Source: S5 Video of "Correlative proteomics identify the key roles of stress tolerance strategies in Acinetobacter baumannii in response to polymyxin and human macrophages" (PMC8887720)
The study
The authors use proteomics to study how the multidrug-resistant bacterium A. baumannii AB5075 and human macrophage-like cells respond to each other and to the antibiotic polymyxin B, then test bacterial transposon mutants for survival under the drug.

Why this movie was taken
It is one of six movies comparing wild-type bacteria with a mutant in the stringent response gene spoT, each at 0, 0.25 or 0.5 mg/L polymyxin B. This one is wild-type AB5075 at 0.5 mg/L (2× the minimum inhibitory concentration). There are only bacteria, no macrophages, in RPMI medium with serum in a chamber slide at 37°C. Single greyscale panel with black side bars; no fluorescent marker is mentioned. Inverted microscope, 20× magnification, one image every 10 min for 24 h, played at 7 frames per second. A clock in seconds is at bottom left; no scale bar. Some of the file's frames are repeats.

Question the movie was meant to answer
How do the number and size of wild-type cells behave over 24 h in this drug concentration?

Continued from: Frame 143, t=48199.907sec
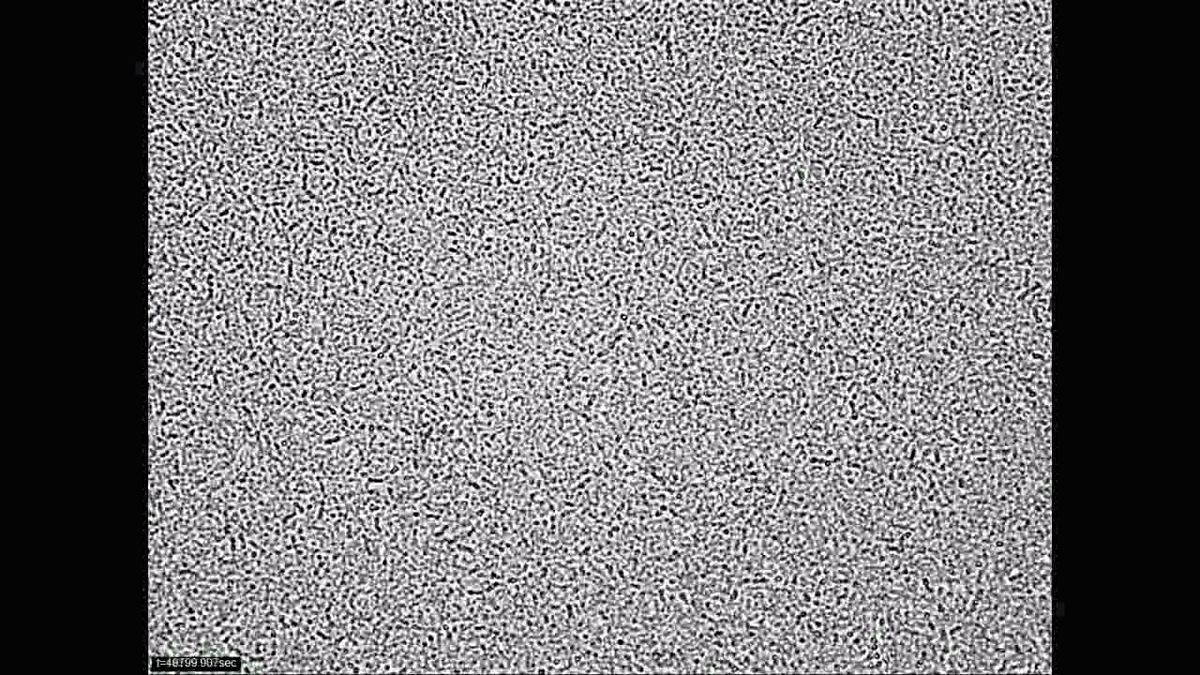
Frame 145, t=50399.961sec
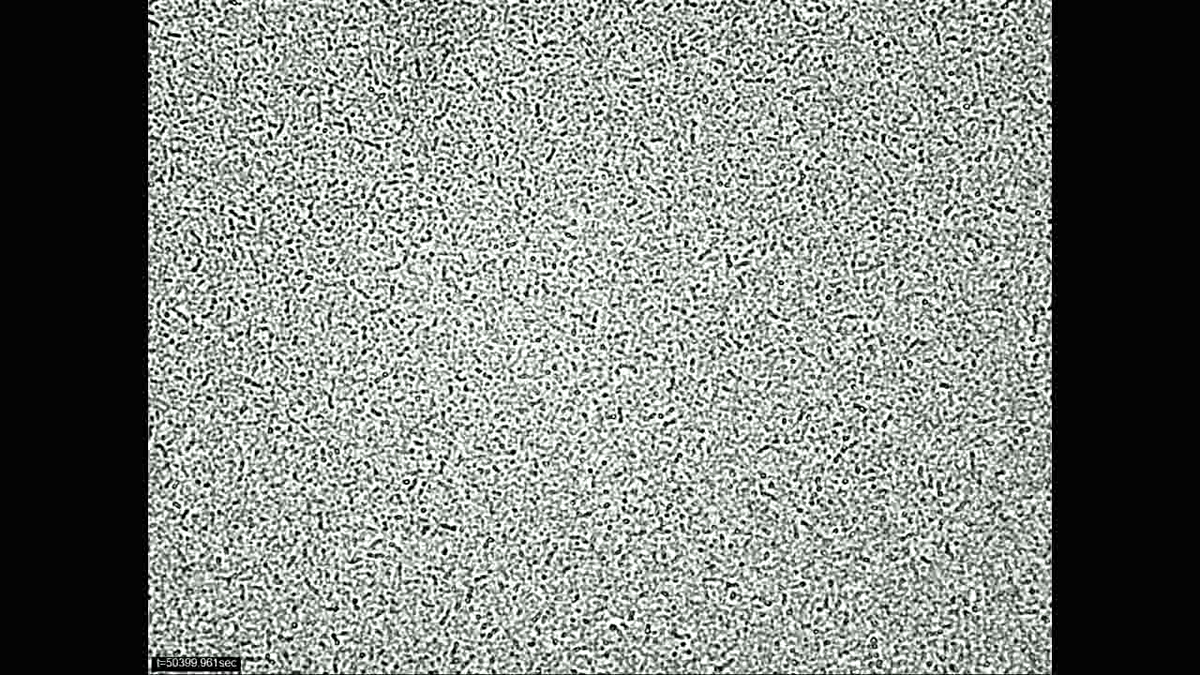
The wild-type population is holding its near-continuous layer at 14 h, with no clear further gain in number and no sign that polymyxin B has regained control. Cells remain crowded in every part of the chamber floor in view, with no bare patches or moving front, though only one ten-minute step has passed, so this adds little about how long the regrowth lasts. Division could still be adding cells above or between those already overlapping; slowing as nutrients fall is equally possible.

Dark short rods and constricted doublets are again distinct, so the shortening I described earlier was probably at least partly an effect of halos and compression. Their dense appearance suggests retained cytoplasm, and the doublets suggest recent or ongoing division.

Small ring-like bodies with pale centres are more evident, especially in the less crowded half. They may be drug-damaged cells losing contents, or upright cells seen end-on; sharper contrast alone could reveal more of them. They are much smaller than the earlier swollen chains, and no lysis is resolved.

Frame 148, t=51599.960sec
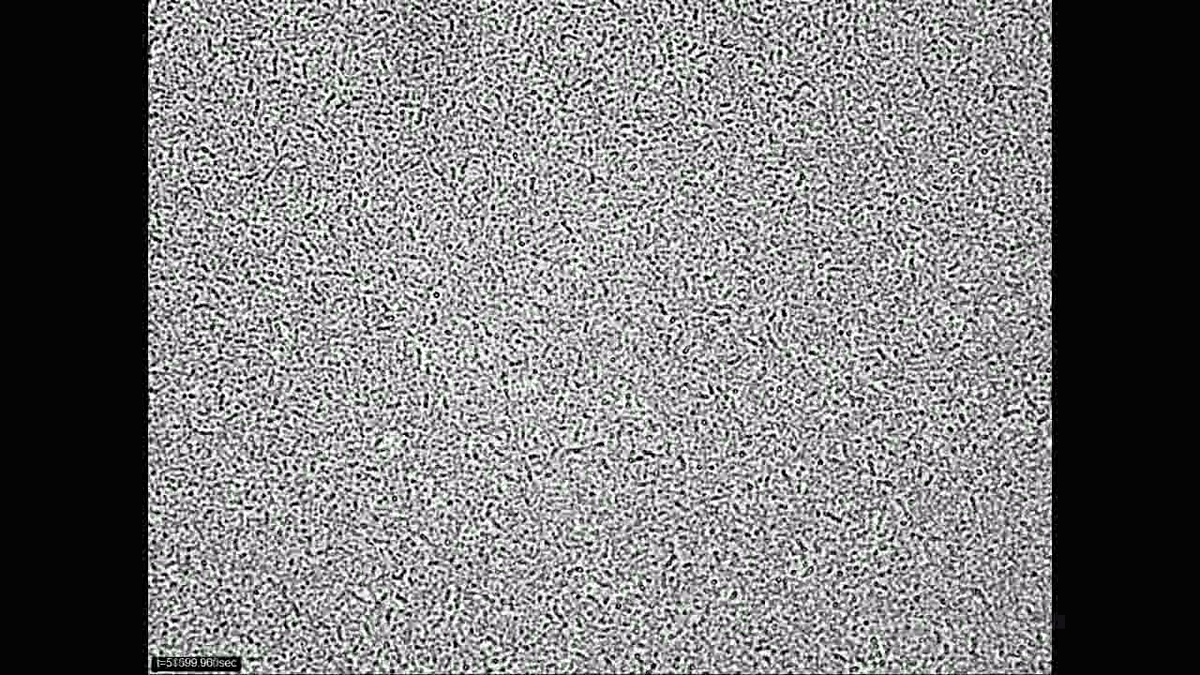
The wild-type population shows no clear change over these 20 minutes: at 14 h 20 min the layer is still nearly continuous, with no gaps opening and no sign that polymyxin B is thinning it. The drug-exposed cells are therefore at least maintaining their number in view. Optical crowding means that continued division, division balanced by loss, or a slowdown as nutrients fall would all look much the same.

Most cells remain short, dark rods, dots and occasional doublets, consistent with dense cytoplasm held inside the envelope. Their arrangement has changed and individuals cannot be matched, so many are probably loosely attached or suspended, as the earlier drift suggested. The small ring-like bodies persist as scattered singles but stand out less in this coarser, more compressed image, so their apparent increase at 14 h was probably partly a contrast effect and is weak evidence for growing drug damage. No lysis or return of swollen chains is resolved.

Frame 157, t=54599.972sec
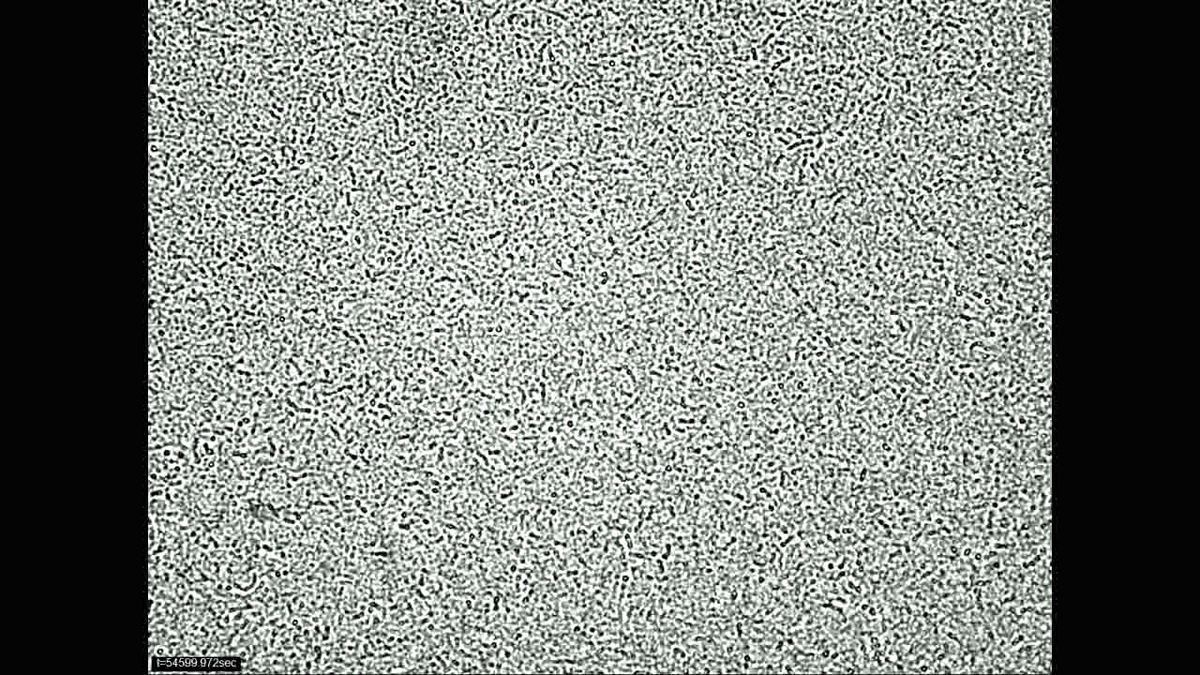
The wild-type population is still holding its crowded layer at 15 h 10 min, with no clear gain or loss over these 50 minutes. Polymyxin B at twice the MIC has not thinned it, so the regrown cells have kept their numbers in view for nearly two hours. Slow division hidden by the crowding, turnover, or a slowdown as nutrients fall all remain possible.

A small, diffuse grey patch, either a loose cell clump or debris, seems to travel in a nearly straight line at a steady pace over the last 30 minutes, and a second is now visible nearby. Such movement suggests a gentle medium current, which can keep bringing in and removing loose cells. The patch may ride above the bacteria, so the layer itself need not be moving.

Dark rods, doublets and ring-like bodies look crisper only in this last, sharper image, which supports contrast rather than new envelope damage. No lysis or swollen chains are resolved.

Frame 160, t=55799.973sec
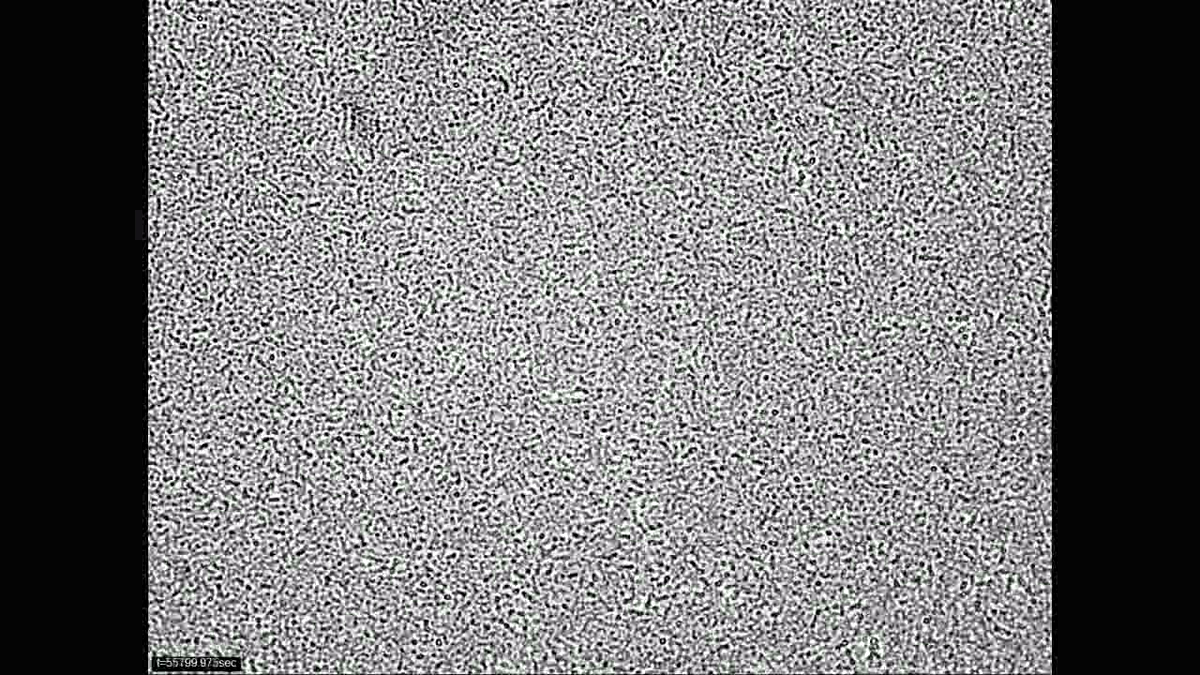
The wild-type population is maintaining its crowded layer at 15 h 30 min, with no clear gain or loss in these 20 minutes and still no thinning by polymyxin B. Short dark rods and doublets look more tightly packed and fewer ring-like bodies stand out, but this appeared in one step along with a coarser, more compressed image. It is therefore weak evidence for new division or for recovery of damaged envelopes.

The medium still seems to be moving. The grey patch followed earlier appears to continue toward the edge of the view and can no longer be found, while another, far from it, drifts in broadly the same direction. Two separated clumps moving alike support a shared current over independent motility. Loose bacteria may be carried too, so steady crowding could hide exchange of cells as well as slow growth or a nutrient-limited plateau. No lysis or swollen chains are resolved.

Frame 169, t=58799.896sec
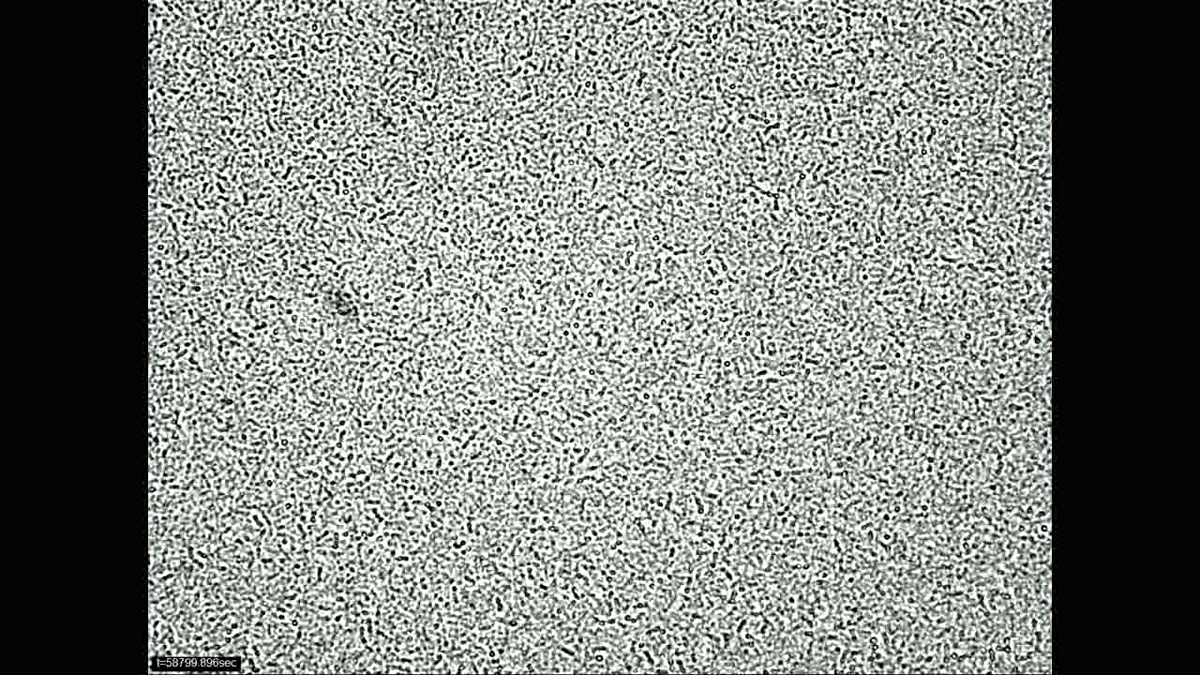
The wild-type population is still holding its crowded layer at 16 h 20 min, with no clear gain or loss over these 50 minutes, so it has now kept its numbers in view for about three hours at twice the MIC of polymyxin B. A nutrient-limited plateau is becoming more plausible, although slow division, turnover or exchange with cells in the medium could still be hidden by the crowding.

The grey clump keeps moving in roughly the same direction without dispersing, but in uneven steps, with the last ones generally shorter. A weakening or irregular current, or intermittent contact of the clump with the cells below, would fit better than the steady flow I suggested earlier. Whether it is aggregated bacteria or debris remains unclear.

Dark rods and doublets stand out again, as do ring-like bodies, including a small string of them near one corner. They become clear only in this sharper last image, so they are weak evidence for new envelope damage, and no lysis is resolved.

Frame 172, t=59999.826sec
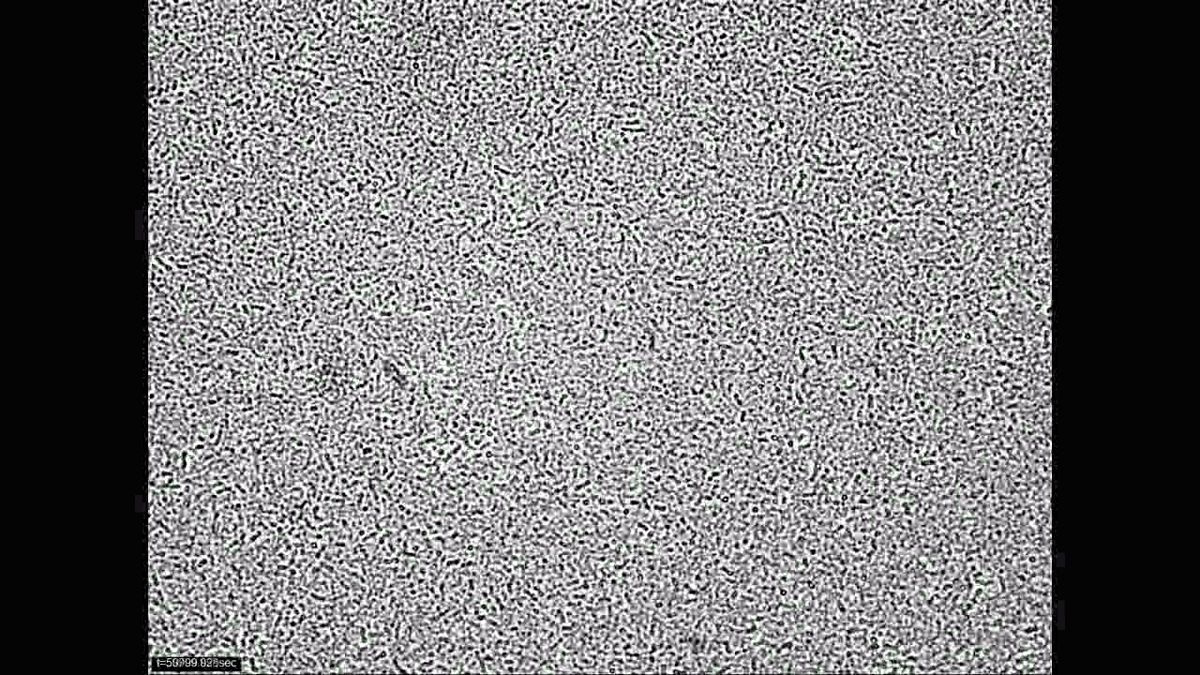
The wild-type population still holds its crowded layer at 16 h 40 min, with no clear gain or loss in these 20 minutes and no thinning by polymyxin B. Slow division, balanced turnover or a nutrient-limited plateau all remain possible. The cells look more tightly packed and ring-like bodies fewer, but this came in one step with a coarser image, so it says little about growth or envelope repair.

The medium is still moving. The familiar clump travels a short, even distance in each ten-minute step, while a darker, elongated one, if correctly matched, covers three to four times as much in the same direction and draws level with it. A third, farther off, seems to move about as fast. A current that is slower near the floor, or drag from the cells below, would explain the difference, so my suggestion that the current was weakening now looks less likely. Loose bacteria may be carried too, so exchange could help hold numbers steady.

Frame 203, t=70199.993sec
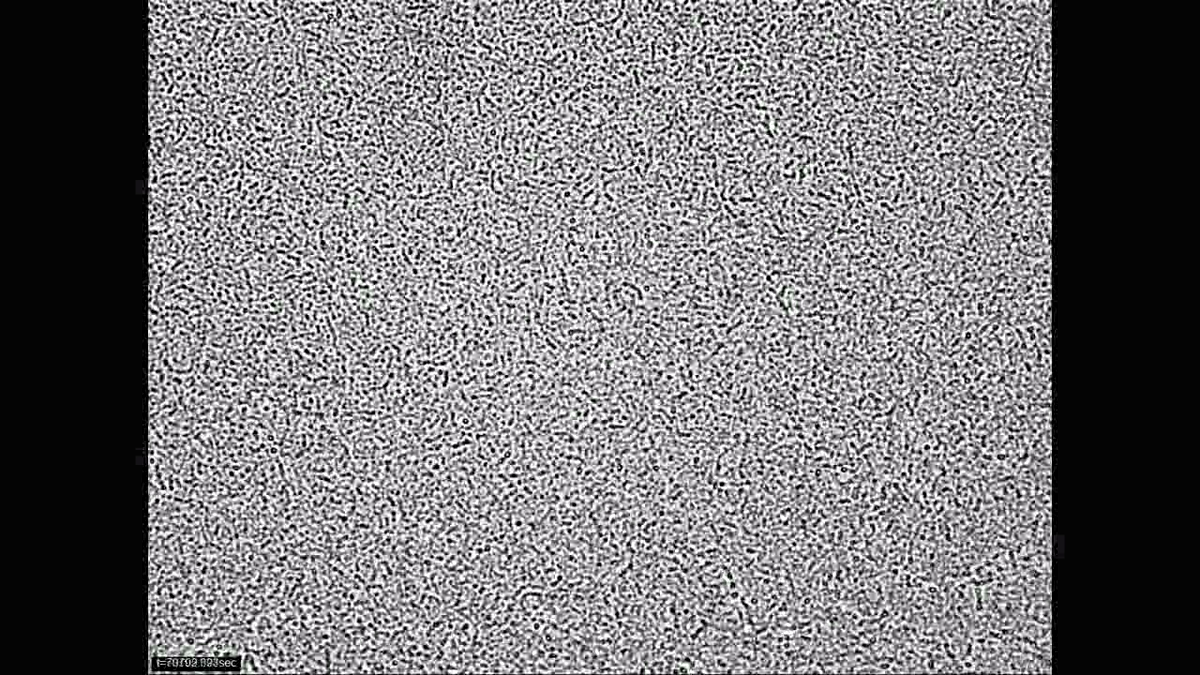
The wild-type population still holds its crowded layer at about 19 h 40 min, well over six hours after it became nearly continuous; the clock digits are smeared, but the regular spacing of images gives this time. Polymyxin B has opened no gaps over these three hours, and cell number shows no clear net change. A nutrient-limited plateau now looks more likely, because such a long standstill follows rapid regrowth, though slow division, turnover or exchange with the medium could still be hidden. In many bacteria starvation raises (p)ppGpp and slows growth; the A. baumannii SpoT only breaks (p)ppGpp down (PMC9974481), so it could limit that brake here, but this movie cannot show it.

The cells remain short dark rods, dots and doublets, with scattered ring-like bodies, and no swelling or lysis is resolved. Sparser-looking moments come only where the file stores a fresh, sharper image and then reverse, so they are not cell loss.

A clump, if it is the same one throughout, slows as it nears the edge of view and then disappears from it. A weakening current or drag against the bacteria would fit, so I dismissed weakening too readily.

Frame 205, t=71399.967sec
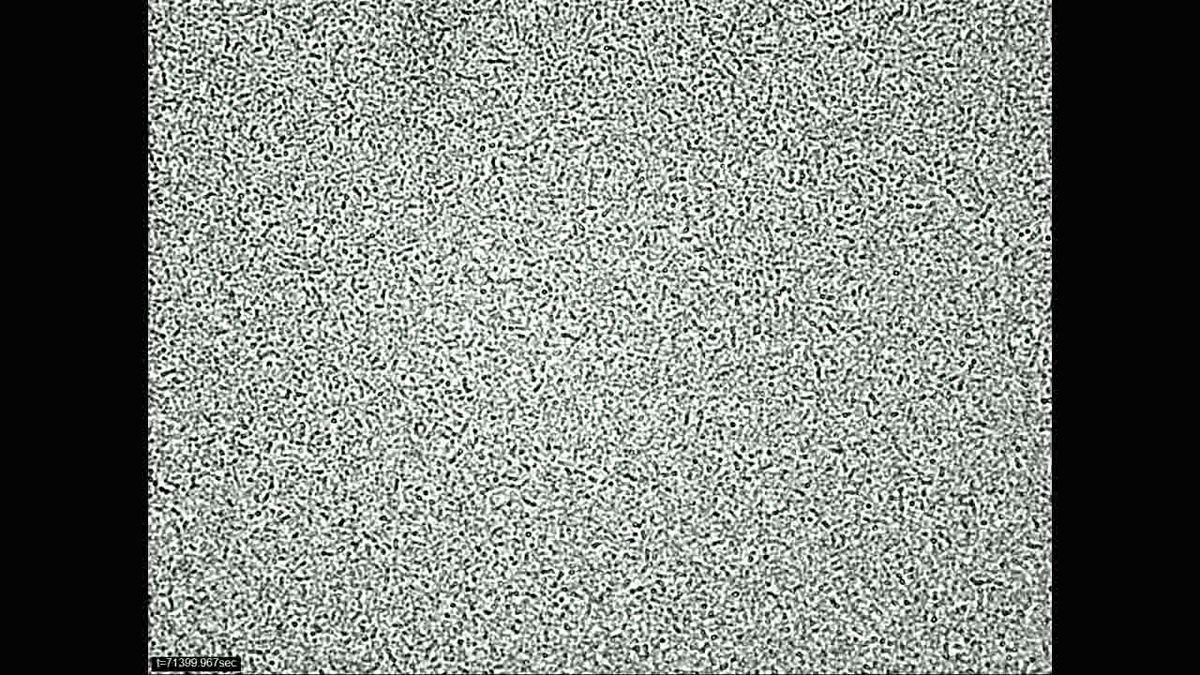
The wild-type population still covers the chamber floor at 19 h 50 min, ten minutes later, with no clear gain or loss and no gaps opened by polymyxin B. The cells look more separated, with dark rods and doublets standing out against paler spaces, but this comes in one step with a freshly stored, sharper image, as it does every 70 minutes, and in the drug-free companion movie too. It is therefore not evidence of cell death or detachment.

Most cells remain compact and dark, consistent with dense cytoplasm held inside the envelope. Small ring-like bodies are still scattered among them, with no clear rise in number, and no swollen chains or lysis are resolved. The cells' arrangement has changed so completely that individuals cannot be matched, which fits a loosely held layer still being shuffled by the medium. A nutrient-limited plateau remains plausible, but balanced division and loss, or exchange with suspended cells, would look the same.

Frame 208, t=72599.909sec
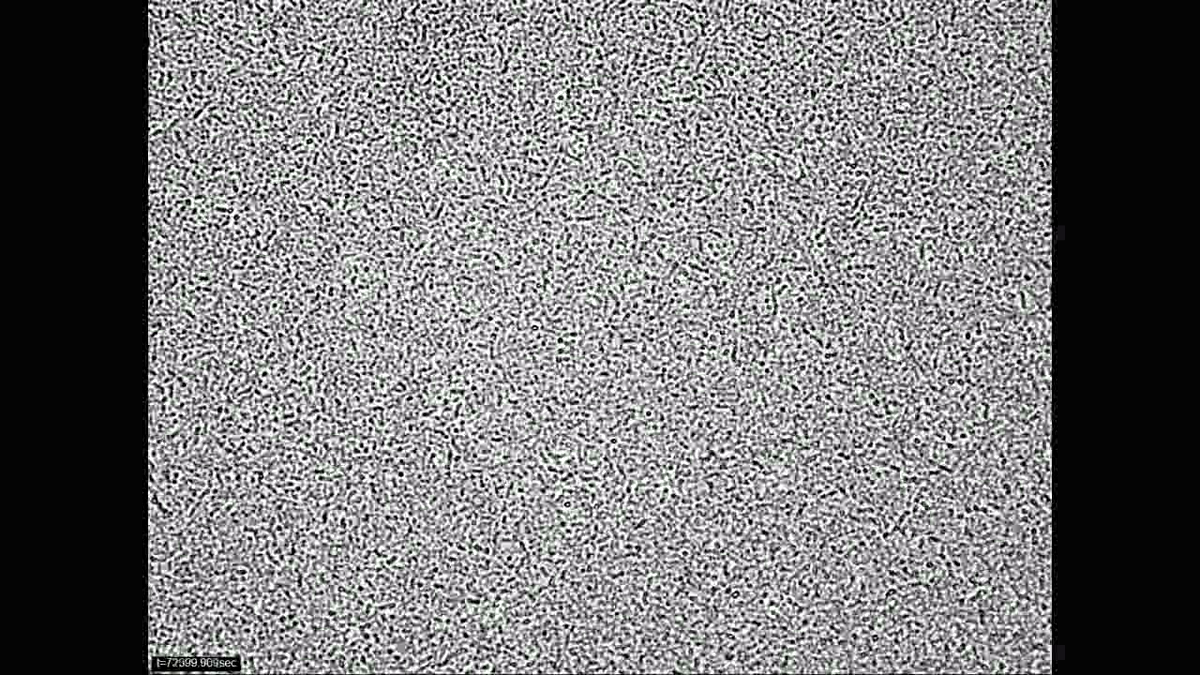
The wild-type population shows no clear change in number over these 20 minutes. At 20 h 10 min it still covers the chamber floor, about seven hours after the layer became almost continuous, and polymyxin B at twice the MIC has opened no gaps. The paler spaces between cells have closed again as soon as the image coarsened, much too abruptly for regrowth. This supports my reading that the sparser look was not cell death or detachment.

Most cells are still short, compact rods, dots and occasional doublets, with a few scattered ring-like bodies and no resolved swelling or lysis. Such stable cell size and crowding suit a nutrient-limited plateau, but doublets alone cannot show whether division continues. Their arrangement has changed again, so many cells are probably still loosely held and moved by the medium, and exchange with suspended cells could hide slow growth or loss.

